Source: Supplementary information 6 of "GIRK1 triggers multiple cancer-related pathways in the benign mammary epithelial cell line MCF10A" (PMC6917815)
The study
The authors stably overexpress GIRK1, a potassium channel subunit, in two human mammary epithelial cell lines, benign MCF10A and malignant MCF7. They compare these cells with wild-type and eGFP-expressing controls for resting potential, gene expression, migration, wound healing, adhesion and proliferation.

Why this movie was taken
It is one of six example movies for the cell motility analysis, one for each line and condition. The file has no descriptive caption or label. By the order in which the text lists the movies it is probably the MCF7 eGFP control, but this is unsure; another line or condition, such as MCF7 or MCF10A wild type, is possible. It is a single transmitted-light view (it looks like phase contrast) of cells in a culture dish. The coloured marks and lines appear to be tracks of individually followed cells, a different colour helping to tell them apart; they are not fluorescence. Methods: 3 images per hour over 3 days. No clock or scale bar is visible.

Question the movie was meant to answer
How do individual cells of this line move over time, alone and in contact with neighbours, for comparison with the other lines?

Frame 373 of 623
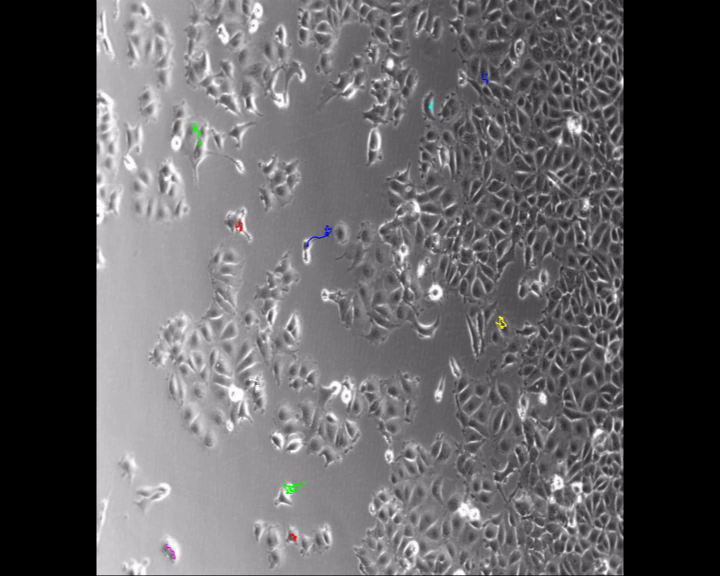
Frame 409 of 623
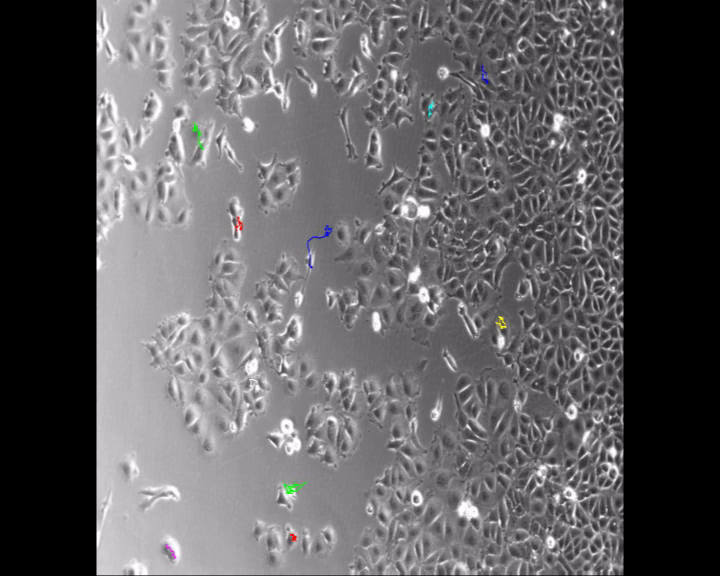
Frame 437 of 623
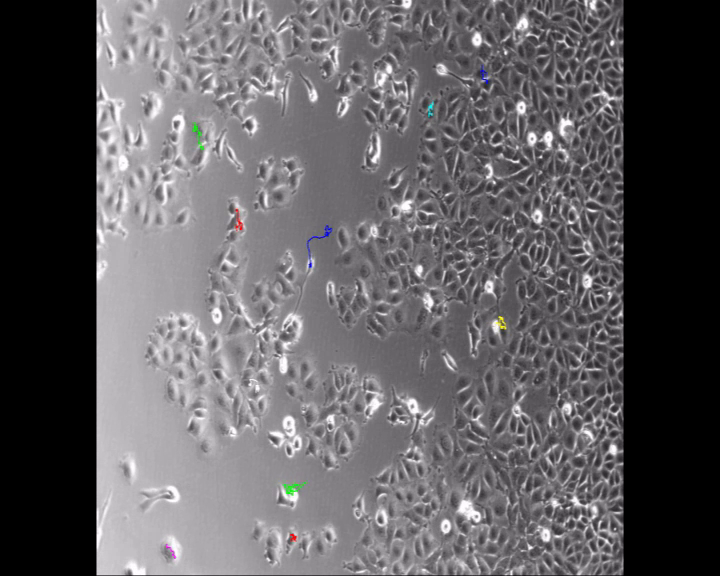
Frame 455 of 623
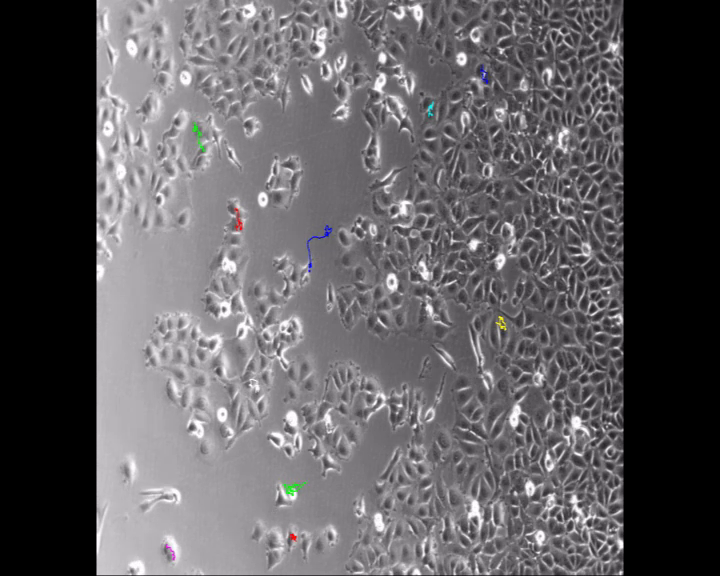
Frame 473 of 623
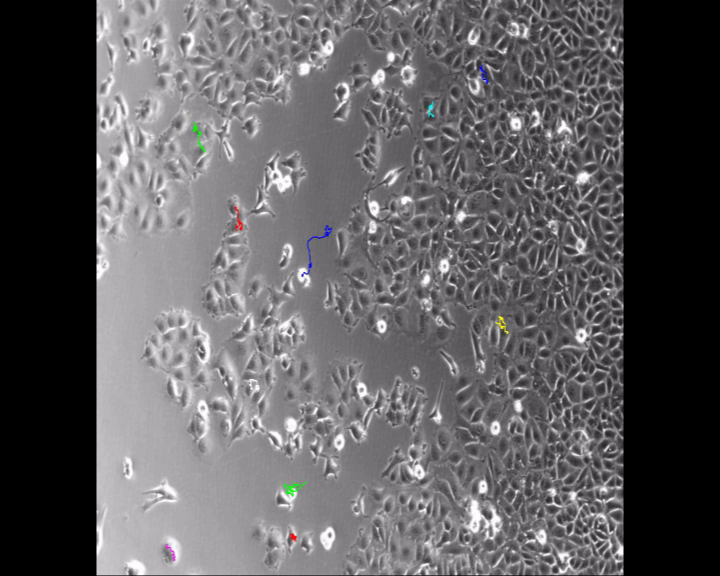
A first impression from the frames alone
The departure, stretching and snapping tether fall when this lineage is due to divide again. Seen: the lineage divides around frames 107-123. One daughter leaves by 338-373, stretches into two bodies joined by a thin strand (409-437), and the strand snaps by 455, leaving a living body at each end. Other tracked lineages appear to round a second time about 285-355 frames after their first division, which would place the next division here at roughly 395-475. Inference: the strand may be a late intercellular bridge between daughters crawling apart, not only a stuck tail. The rounded, stalled remainder would then be a daughter. No clear mitotic sphere was identified first, so this is a timing argument only.

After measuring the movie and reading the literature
Stretched cell is probably not a dividing pair
One tracked cell drew out into two bodies joined by a thin thread that broke; no rounding or furrow was seen in the 44 images up to the break, so the thread is more likely an over-stretched crawling cell than a bridge between new daughters, although the nuclei could not be counted.

The deciding test, counting nuclei in the two bodies, cannot be run on unlabelled phase contrast. What follows is a judgement from one cell's shape and image order.

The first reader saw a tracked daughter leave its sister, become two bodies on a thread, and snap, and suggested that the thread was a bridge between new daughters because a division was roughly due. The sequence is real; the bridge reading is not supported, though not excluded.

The lineage divides conventionally: sphere at 101-105, furrow at 109, two cells at 113. The tracked daughter stays by its flat sister until about 319, then pushes out a bright front. This moves left and down, with the dark body and the authors' track mark behind it. From 395 the waist narrows; a strand is visible in all 13 distinct images from 405 to 449. The tip meets the lower-left island at 427-437. By 451 the lower end is free, and by 455 the upper part has shortened into the tracked body.

None of the 44 distinct images from 301 to 455 shows a mitotic sphere or furrow. The front body reaches 50 pixels in a detector that gives 62-95 for the first mitosis, but a fresh daughter gives only 32, and brightness is also similar, so size alone decides nothing. Rounding briefer than one image interval would be missed.

A large bright mass appears at the tracked spot at 467-473, 102 images after the first rounding. The timing guess was reasonable, but this follows the break. I do not call it a proven mitosis: I count four cells before and four bodies after.

A second cell is a dumbbell from frame 1 and draws back into one sphere at 145-151. It suggests that two bodies on a thread can be one cell, but its earlier history is unseen. In MOESM4 two cells crawl as bulb plus shaft, at least one after a recent division; no severed strand was seen in those crops. Two other motility movies were only glanced at.

I favour an over-stretched crawling cell at about 80%. Adhesion and traction as the cause are untested. Whether a fragment stayed is unsettled: a bright body sits at the island edge from 435 to at least 573, over cells already there.

Figs 4-7, the two supplementary documents and the text passages I read do not mention the event. The nearest paper opened, PMC2645504, already describes crawling that draws out a thin cable and tearing without mitosis in Dictyostelium. What remains is one unlabelled mammary example, of low interest.

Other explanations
1. Late intercellular bridge of a second division (the reader's idea), about 8%. For: the interval fits; a bright body persists at each end. Against: 0 of 44 images with sphere or furrow; the bright front grows from one cell; compact rounding comes only after the break.
2. Division without rounding, or splitting of a binucleate cell, about 7%. For: two bodies last for hours. Against: no sign of two nuclei, but nuclei cannot be counted here.
3. Bridge left from the first division (109), about 2%. Against: the first sister stays behind and the strand does not join it.
4. Track or display artefact, or contact between two unrelated cells, about 3%. Against: strand in 13 consecutive distinct images, both bodies traced back to one cell.
Within the 80%, about 25 points are for a cytoplasmic fragment left on the island (bright body 435-573; against: it overlaps existing edge cells and the upper strand returns to the tracked body).

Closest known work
Nearest opened: PMC2645504 (passages): model of locomotion and cytofission; two parts crawl apart leaving a thin connecting cable, and cell-cycle-independent tearing (cytokinesis C) in Dictyostelium. Same: a cable drawn by crawling without mitosis. Different: Dictyostelium and model. Left as new: only one unlabelled example in a human mammary line, without proof that anything was severed off.
PMC7407199 (opened, a check, passages): NCKAP1-deficient fibroblasts elongate, anchor one protrusion and pull the large body. Same: long front, lagging body. Different: mutant fibroblasts; the passages show no break.
PMC9786993 (opening of abstract only): long thin retraction fibres behind migrating cells. Different: rear fibres, no large front body.
PMC7614879 (opening of abstract only): retraction fibres in mitosis, severed under Ras. Different: fibres of mitotic cells.
Searches 26-28, 33, 34, 36-38 returned no matching event in MCF7 or MCF10A; this is a limited search of titles and abstracts.

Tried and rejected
Bridge of a second division: disfavoured, not excluded. Taking 467-473 as a clean second mitosis: dropped, four cells before and four bodies after. Using front-body area or brightness as proof: dropped, a fresh daughter gives similar values. Strand ridge profiles: too noisy, timing rests on inspected images. Second dumbbell as a severing event at 141: dropped, 145-151 show it drawing back into one sphere. MOESM4 blue pair as a strand case: dropped, two bodies drift apart with no thread resolved.

